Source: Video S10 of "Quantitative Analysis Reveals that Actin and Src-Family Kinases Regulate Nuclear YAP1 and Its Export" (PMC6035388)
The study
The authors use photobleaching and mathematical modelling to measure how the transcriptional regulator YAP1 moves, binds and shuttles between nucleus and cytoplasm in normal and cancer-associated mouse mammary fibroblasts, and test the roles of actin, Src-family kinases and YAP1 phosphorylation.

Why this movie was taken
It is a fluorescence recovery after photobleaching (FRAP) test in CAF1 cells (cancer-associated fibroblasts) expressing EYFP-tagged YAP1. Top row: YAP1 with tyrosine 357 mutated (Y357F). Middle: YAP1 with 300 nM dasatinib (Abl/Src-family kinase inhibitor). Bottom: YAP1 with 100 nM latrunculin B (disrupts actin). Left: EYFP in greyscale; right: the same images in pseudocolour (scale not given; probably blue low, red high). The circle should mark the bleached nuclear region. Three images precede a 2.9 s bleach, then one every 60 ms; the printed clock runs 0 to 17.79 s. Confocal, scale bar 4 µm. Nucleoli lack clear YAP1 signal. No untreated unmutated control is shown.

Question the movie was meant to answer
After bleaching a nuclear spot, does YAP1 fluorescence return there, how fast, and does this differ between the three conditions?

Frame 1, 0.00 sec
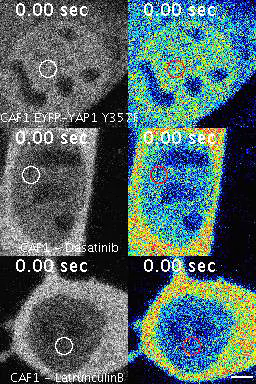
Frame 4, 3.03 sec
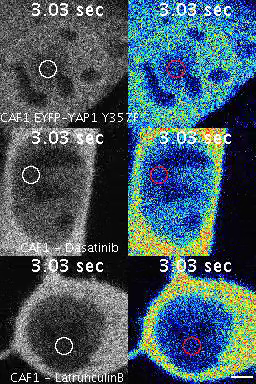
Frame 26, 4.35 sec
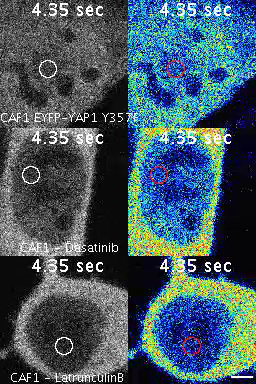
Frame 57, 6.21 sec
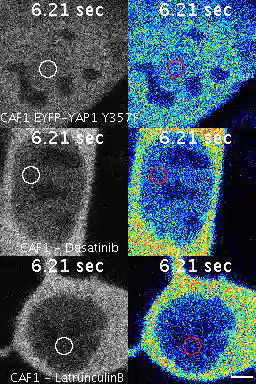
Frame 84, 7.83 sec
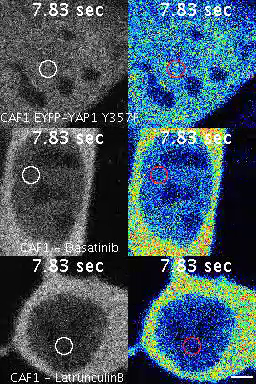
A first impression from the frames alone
Blocking the kinases empties the nucleus of YAP1, but removing their Y357 target site does not. Seen in frames: before the bleach the dasatinib nucleus holds roughly 55% of its cytoplasmic YAP1 signal, while Y357F YAP1 is about as high in the nucleoplasm as in the brightest adjacent cytoplasm. Both patterns last through the movie. Established: dasatinib inhibits Src-family kinases and Abl, and in other cells these also act on other YAP tyrosines, on adhesion and actin, and on LATS. Inference: if Y357 phosphorylation were the main route, mutant and drug should look alike. The mismatch suggests dasatinib redistributes YAP1 largely by another route. The latrunculin nucleus is also YAP1-poor, which makes an actin or adhesion route plausible. One cell per condition and no untreated control in this movie keep confidence low.

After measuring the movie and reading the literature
Kinase drug lowers nuclear YAP1; Y357 mutation doesn't
In the few cells measured here, a kinase-blocking drug leaves the gene regulator YAP1 scarce in the nucleus while removing the kinases' best-known target site on YAP1 does not; the source paper already reports this in larger samples and draws the same conclusion.

YAP1 shuttles between cytoplasm and nucleus, and cancer-associated fibroblasts hold it in the nucleus. Src-family kinases favour this and also promote YAP1 phosphorylation on tyrosine 357. The obvious idea is that dasatinib works by removing that phosphate. The first reader saw that drug and mutation do not look alike and argued for another route. The deciding test, dasatinib on Y357F cells, was not found in what I read and cannot be done from these movies.

The observation holds in small numbers. Before the bleach, the dasatinib nucleus has 0.53 of its cytoplasmic signal and the latrunculin nucleus 0.39. The Y357F nucleus has 1.35 times its average cytoplasm and 1.14 times its brightest. The order lasts, but all ratios fall because the bleach removes nuclear fluorescence. 'Empties' overstates it.

With Video S11 added, 3 of 3 Y357F cells are above 1, 4 of 5 dasatinib cells are at about 0.5-0.6, and 8 of 8 latrunculin cells are at 0.34-0.71. One very dim dasatinib cell at the image edge reads 1.22, against the claim; another reads 1.21 if its thin rim is used as cytoplasm. Untreated CAF1 with wild-type YAP1 are above 1 in 4 of 4 cells from three movies, so Y357F looks untreated, while dasatinib looks like normal fibroblasts (0.27-0.50). EGFP alone is even before bleaching (0.98).

Cause is not visible in the movie. The interpretation rests on the paper, which reports it outright: Y357F and the triple tyrosine mutant localise like wild-type, and the drugs' effect 'cannot be accounted for solely by direct YAP1 tyrosine phosphorylation'. Figure 6B shows the drug effect in more than 60 cells. Figure 6I gives export of 0.018 per second for wild-type and Y357F, 0.044 for dasatinib and 0.067 for latrunculin. Figure 4G shows that export alone can switch the distribution.

One result narrows the claim. Y357F does resemble the drug in chromatin binding, 10.4% bound against 9.1%, with wild-type at 21.8%, and it lowers transcription. Drug and mutation part over export and localisation, not over everything. A LATS route acts in melanoma cells; here S127 is reported unchanged although the LATS-site mutant resists the drugs. Which Src substrate controls export is open. Supplementary Figure S6, which plots Y357F localisation, could not be viewed.

Verdict: a correct reading of a real difference, already measured and published in the source. Nothing is left as new.

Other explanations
1. Cell-to-cell variation (5%). For: one cell per condition here, wide spread in Fig 6B, one contrary dasatinib cell of 5. Against: 3 of 3 vs 4 of 5 over two movies, and n>60 for the drug in Fig 6B.
2. Other Src-target tyrosines, Y341/Y394 (5%). Against: 3YF is reported to localise like wild-type; plotted only in Fig S6I/J, which I could not view.
3. LATS/S127 as the main route here (10-15%). For: dasatinib raises pS127 and pS397 in A375 (PMC6378979), and 5SA resists the drug. Against: pS127 reported unchanged in CAF1.
4. Abl rather than Src (5%). Against: saracatinib works, imatinib does not.
5. Display, saturation, bleaching or nuclear volume (2%). Against: pre-bleach ratios, EGFP 0.98, at most 1% saturation.
6. Endogenous wild-type YAP1 masking a mutant defect (small, inference; untested here).

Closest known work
PMC6035388 (opened; source): same cells, same comparison, same conclusion, quantified. Nothing is left as new.
PMC6378979 (passages opened): dasatinib lowers YAP/TAZ activity and raises LATS-site phosphorylation in melanoma cells; sorts Src routes into direct YAP phosphorylation, Hippo-independent, and LATS repression. Same idea of an indirect route; differs in cell type and in pS127.
PMC10605228 (passages opened): review citing the source for Src/cytoskeleton control of YAP export.
PMC9658092 (search abstract only): a Src/p38 inhibitor moves YAP to the cytoplasm in glioma; no tyrosine mutant mentioned.

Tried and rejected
Contrast due to choosing dim cytoplasm in the Y357F cell: rejected, brightest cytoplasm still gives 1.14, though single ROI pairs reach 0.98. Due to nuclear bleaching: rejected, present before it. Saturation, repeats, general nuclear exclusion: rejected. A post/pre ratio map did not give a sharp Y357F nuclear outline, so that boundary was placed by eye. Misplaced ROIs: CAF1 wild-type on a nucleolus (both values given) and Y357F neighbour on background (replaced). An earlier draft called the second S11 dasatinib cell unusable; re-measured at 0.54 against its own bright cytoplasm and 1.21 against its thin left rim.

